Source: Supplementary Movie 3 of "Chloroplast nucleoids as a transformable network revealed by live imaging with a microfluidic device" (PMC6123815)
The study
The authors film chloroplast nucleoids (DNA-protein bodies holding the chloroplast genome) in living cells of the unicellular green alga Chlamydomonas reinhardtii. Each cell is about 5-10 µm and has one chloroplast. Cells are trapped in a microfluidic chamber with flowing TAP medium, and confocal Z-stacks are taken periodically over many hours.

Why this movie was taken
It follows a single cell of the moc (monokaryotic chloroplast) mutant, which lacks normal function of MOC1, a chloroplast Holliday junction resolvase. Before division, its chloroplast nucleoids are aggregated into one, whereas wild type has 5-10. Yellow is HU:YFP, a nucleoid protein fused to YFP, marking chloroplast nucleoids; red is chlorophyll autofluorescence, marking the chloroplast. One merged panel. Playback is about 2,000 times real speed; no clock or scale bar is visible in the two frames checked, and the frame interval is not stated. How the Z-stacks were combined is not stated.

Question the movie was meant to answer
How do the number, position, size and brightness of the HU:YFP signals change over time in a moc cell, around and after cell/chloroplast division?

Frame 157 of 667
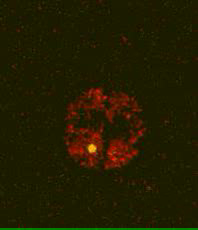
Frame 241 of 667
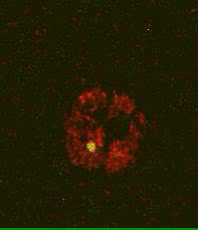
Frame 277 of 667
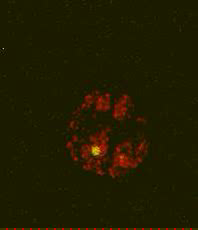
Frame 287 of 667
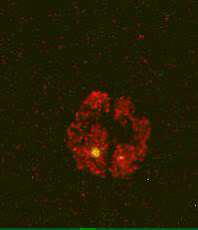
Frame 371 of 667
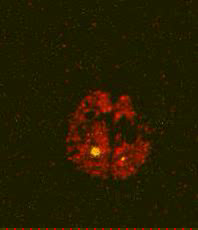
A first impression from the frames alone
A nucleoid arises and grows in a chloroplast half that first showed no HU:YFP focus. Seen: no focus in this half at 73-115, weak speckle by about 153, a fixed point by 210-248, and a compact body brightening to 667, while the large body stays whole with no visible fragment leaving it. Inference: sparse genomes below detection were inherited and then replicated, compacted or gathered HU:YFP. Established: HU binds DNA, but its signal does not measure DNA amount. If the DNA is replicating, a chloroplast can rebuild a nucleoid from very few genomes without normal MOC1 function.

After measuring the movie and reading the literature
New chloroplast nucleoid grows where none was visible
In one mutant algal cell, the chloroplast half that missed the single large DNA body shows no spot above noise at first, then forms one that brightens at least several-fold; the authors made the movie to show this and already report it.

What cannot be tested comes first: this movie has no DNA stain, raw Z-stack or replication block, so whether the new spot gains DNA or only protein is open.

The moc mutant gathers its chloroplast DNA into one body, which on division goes to one half. In the one cell of Movie 3, a new HU:YFP spot arises in the other half. From frame 133 it is brighter than every equal-sized region tested elsewhere in the cell; before that other regions match it. One coarser test hinted at a precursor at 103-133, but the finer test did not establish it. Compact spots below about 1% of the large body's displayed signal would be missed, and thinly spread signal could be larger. The spot then rises from ~400 to ~3,120 display units.

Two measurements limit this. The large body is flat-topped by the display, so its steadiness does not rule out a small loss of material or drift in focus or gain. The new spot itself nears the ceiling from about frame 337, so the late rise is underestimated and its apparently straight-line growth says little about mechanism.

The first reader missed a second faint spot that appears near frame 300, moves inward and joins the first at about 490-500. This visible fusion adds only a small share.

No other opened movie (0 of 4) gives a clean repeat. Movie 4, the only other moc cell, starts with its second nucleoid present and shows it growing more than the first; a late faint spot in a lobe being cut off has particles trailing to it. Movies 1 and 2, not labelled moc, show spots in the daughters viewed.

The best explanation is that a little DNA was inherited unseen, then gathered and probably copied. Fig. 1l shows minute HU:YFP particles in a daughter without the large body, though Fig. 1p shows none clearly. EdU in one fixed moc pair shows DNA synthesis in both daughters, not at this spot. Averaged green outside the foci did not fall as the spot grew, but sits near display noise. Recruitment or compaction without net synthesis remains possible.

None of this is new. The source paper describes this very cell: emergence at +2:30, a second spot at +5:10, fusion, and the inference that undetectable cpDNA is the template; Fig. 3a,b and the movie legend show the same. The observation is confirmed and the interpretation, which is the authors' own, is partly supported. Interest is low.

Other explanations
(1) HU:YFP recruited or compacted onto a fixed amount of DNA, without net replication: not excluded, no DNA measure; ~35% as the main cause of growth.
(2) A focus already present in an unseen Z plane that drifted into view: the rise over hundreds of frames, a second focus elsewhere that moves independently, and the authors' Z-stacks argue against; the steadiness of the large body does not, since it is clipped; how stacks were combined is not stated. ~8%.
(3) A fragment crossing from the large body after the cleft: nothing is seen crossing, but small particles could be invisible and a small loss from a clipped body would not show; ~7%. Shedding before the cleft is part of the best explanation.
(4) Chlorophyll bleed-through or compression: boxes elsewhere in the cell stay at or below ~11 while the focus rises far above; <2%.
(5) Growth by fusion of visible foci only: the one visible fusion adds ~260-450 of ~3,100 units; rejected for visible foci, open for sub-visible ones.

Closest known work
PMC6123815 (source, the only paper opened): same cell, same event, same inference. Left over here: a rough displayed-flux curve, a detection limit, the share due to visible fusion, and the finding that the display clips; these are technical additions, not new biology. It cites an earlier study (its ref. 14) on survival of moc daughters lacking the aggregate, which I did not open. PMC7078210 (search result only): MOC1 resolvase structure. PMC12636550 (search result only): mtDNA copy-number recovery in human cells, similar in kind. Searches in checks returned no closer paper.

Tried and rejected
Hidden precursor before 133: a check hinted at one at 103-133; the finer box test finds other boxes as bright, so not established. Large body as a brightness control: withdrawn, flat-topped. Linear growth as evidence on mechanism: withdrawn, the focus nears the ceiling. Visible fusion as the main source of growth: too small. Spliced or shifted frames: the jumps move all foci together. Movie 4 as a clean second emergence: rejected, particles trail from the nucleoid. Fall of a diffuse pool in the right half: not seen.

